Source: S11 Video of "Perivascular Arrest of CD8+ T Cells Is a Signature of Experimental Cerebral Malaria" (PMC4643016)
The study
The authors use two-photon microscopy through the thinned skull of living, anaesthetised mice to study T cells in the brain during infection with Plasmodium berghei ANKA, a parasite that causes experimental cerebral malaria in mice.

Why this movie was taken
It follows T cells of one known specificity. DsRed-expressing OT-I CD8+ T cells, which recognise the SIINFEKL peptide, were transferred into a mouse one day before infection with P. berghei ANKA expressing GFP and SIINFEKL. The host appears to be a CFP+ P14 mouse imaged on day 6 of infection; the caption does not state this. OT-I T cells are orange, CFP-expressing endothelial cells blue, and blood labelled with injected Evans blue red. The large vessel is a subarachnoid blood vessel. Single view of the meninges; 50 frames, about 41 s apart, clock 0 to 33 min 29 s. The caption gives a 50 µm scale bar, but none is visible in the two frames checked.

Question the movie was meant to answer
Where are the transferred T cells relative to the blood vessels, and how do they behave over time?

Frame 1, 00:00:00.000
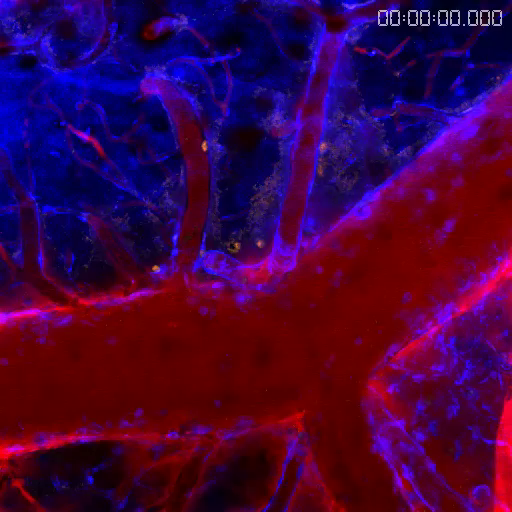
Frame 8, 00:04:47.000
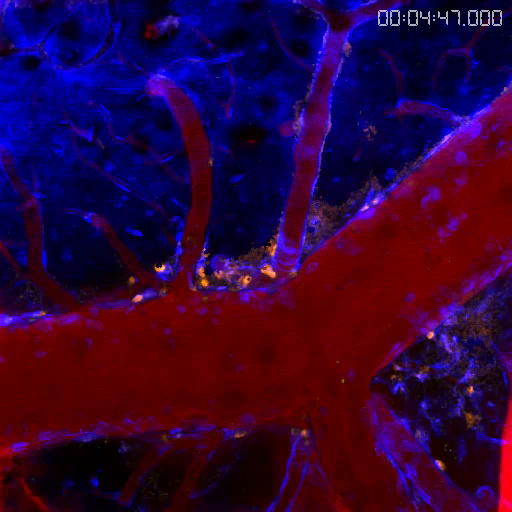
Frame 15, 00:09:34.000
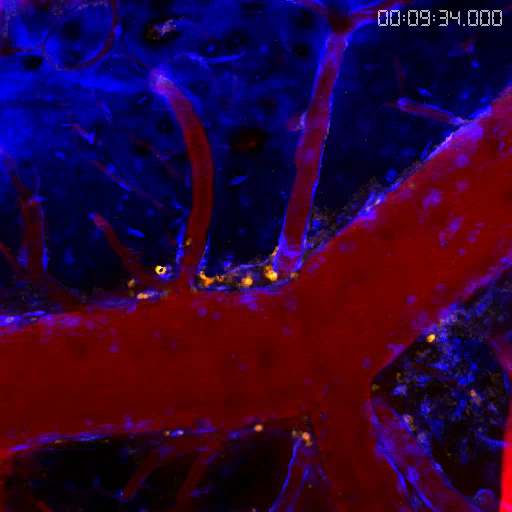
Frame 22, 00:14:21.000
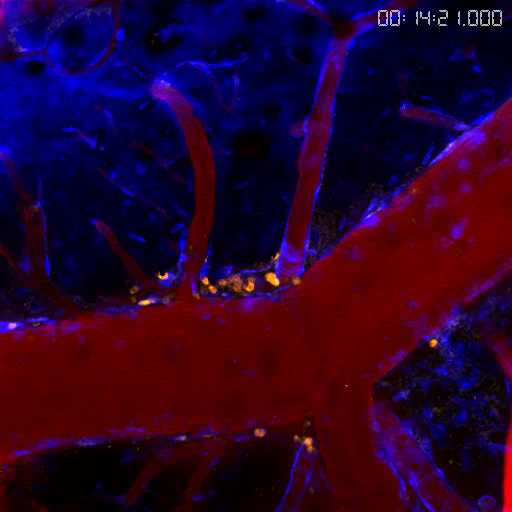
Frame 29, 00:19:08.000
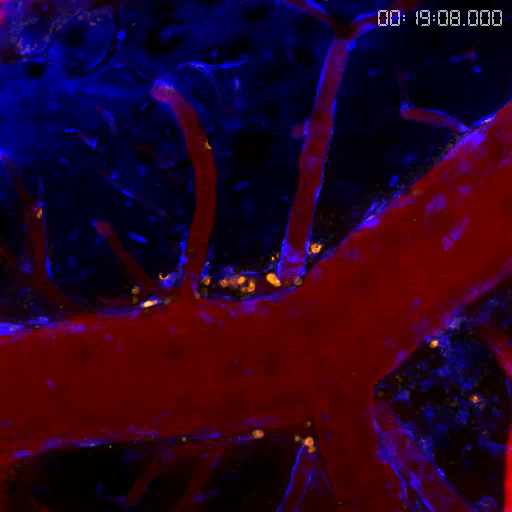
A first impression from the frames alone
One spot on the curved branch wall holds a DsRed body on three separate occasions. A DsRed body sits on nearly the same point of the wall at 00:00-01:22, again from 17:05 to 22:33, and again from 29:23 onward. For most of the time between, the spot looks empty or very faint. The notes treated these as separate cells with no incoming path. Repeated occupation of one point suggests a local stopping site, such as a patch of adhesion molecules, a presenting cell beneath the wall, a capillary mouth or a flow feature of the bend (inference). The first cell was seen sliding away, which favours re-use by different cells. The later losses happened in place, so one cell moving in and out of focus could explain the second and third visits.

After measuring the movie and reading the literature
Three T cell pauses near one wall spot
In a malaria-infected mouse, transferred T cells paused three times within about one cell length of the same place on a small brain-surface vessel, but three pauses in one vessel of one movie cannot show that the spot is special or that each pause was a different cell.

During cerebral malaria, CD8 T cells stop on and around brain-surface vessels. The claim was that one point on a small branch is occupied three times, perhaps because the wall there stops cells. What could not be tested comes first: there is no depth stack, no stain and no second comparable movie, so the cause of stopping is open.

Three occupations are there, with corrections. After registration an orange body sits at y 150-156 in frames 1-4, followed by bodies further toward the large vessel. The stretch is then empty for about 11 minutes. A second body arrives in frame 26 and rests at 144-146 until frame 35. A third appears in frame 42 and rests at 143-145 until frame 47. Two of three rests match within 2-3 pixels; the first is about a cell length away and may lie outside the wall.

Are they different cells? Probably, but not proven. The second body shifts into the vessel before it is lost, and the only opposite-wall bodies in 41 frames appear just afterwards, in frames 38-39. A body lies on the baseward side in the frame before both later rests; such bodies occur in 3 of 41 frames. Other labelled cells keep their brightness. Against this, the linking bodies are faint, sharpness falls in several frames, and a dent in the dye at the site lasts through most of the short gap. One cell dimming and returning therefore remains at 15-20%.

Is the place special? Not shown. From frame 10 on, the only sustained rests on either wall of this stretch are at this site, and a thin dye-filled vessel meets or passes beneath the branch there. Both favour a site. But that is two rests, the first visit is offset, and random stops cluster this tightly about 1-11% of the time in a place chosen after seeing the cluster. Wall points are also re-occupied in S4 and S6 by a rough count. The bend is not sharper there.

The source paper does not report this in the text and figures opened (Figs 8, 9, S7, S13). It measured motility of perivascular cells and labels luminal ones as rolling. The nearest opened paper found OT-I cells mostly luminal, arrested or slowly crawling, in the same disease. Sequential use of one site is established for T cells crossing lymph-node venules. What is left as new is three pauses near one point on one brain vessel.

Best reading: T cells moving along a wall and pausing, about 60%; a real stopping site, about 20%.

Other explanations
1. Local stopping site (adhesion patch, presenting cell, small-vessel contact), about 20%. For: 2 of 2 sustained rests after frame 10 are at y 143-146, and none elsewhere on that stretch; a thin dye-filled vessel meets or passes under the branch at y about 150 right, 155 left. Against: visit 1 is offset; random stops on a 110-150 px wall put three within 10 px 1.3-2.3% of the time, within 14 px 2.5-4.4%, and two within 3-6 px 4-11%, but the site was picked after seeing the clustering, so these cannot be read as significance.
2. Visits 2 and 3 are one cell that changed depth or brightness, about 15-20%. For: 2.7 min gap, rests 2 px apart, dye dent from frame 35, lower sharpness, faint linking bodies. Against: sideways shift before loss, opposite-wall body in frames 38-39, baseward body in frame 41, steady brightness of other cells.
3. Visits 1 and 2 are one returning cell: not excluded, identities cannot be followed across 11 min.
4. Sharpest part of the bend: under 5%; curvature is flat through the site. Other flow features untested.
5. Registration or unmixing artefact: under 3% for visits 2-3; visit 1 (G 114-195) stands well above the vessel-edge haze, but that haze blocks placing it inside or outside the wall.

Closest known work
Nearest, PMC5131904 (Swanson 2016; opened, passages): OT-I cells in the same disease, mostly arrested on or slowly crawling along vessel surfaces, mainly luminal, dependent on MHC I of radio-resistant cells and displaced by anti-LFA-1/VLA-4. Same: pausing and crawling. Left as new: three pauses near one wall point, not mentioned in the passages read.
PMC9715433 (opened, passages): T cells cross lymph-node venule endothelium in sequence at the same site, mean 2.5 per hot spot in 3 h; crossing of the outer layer prefers places covered by CD11c+ cells. Differs: crossing, lymph node; no crossing is shown here.
PMC10407253 (opened, passages): in vitro, second-wave neutrophils lie nearer first-wave cells than random dots. Differs: neutrophils, culture.
PMC10651737 (review) and PMC4102563 opened by passage: no repeated stop site in what was read. PMC8437435, PMC10503216, PMC6527389: search listings only.

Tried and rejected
Per-frame wall fitting failed in frames 1-9 because of vessel-edge haze (offsets jump from +2.7 to -13.9). Per-pixel visit counts in S4 (3.9% of the wall band with exactly two visits, 0.4% with three or more) and S6 (5.1%, 1.8%) mix flicker, movement and true re-use, and the movies are interpolated; only a rough sign. The second branch's kymograph is noisy but shows bright bodies moving tipward and resting near y 225; not a matched control. Flow direction not fixed: CFP+ bodies seem to shift baseward while DsRed bodies go tipward; upstream crawling not claimed. No pixel size, so no speeds in µm. The dye-dent measure was added as a test of the one-cell rival and came out partly in its favour.

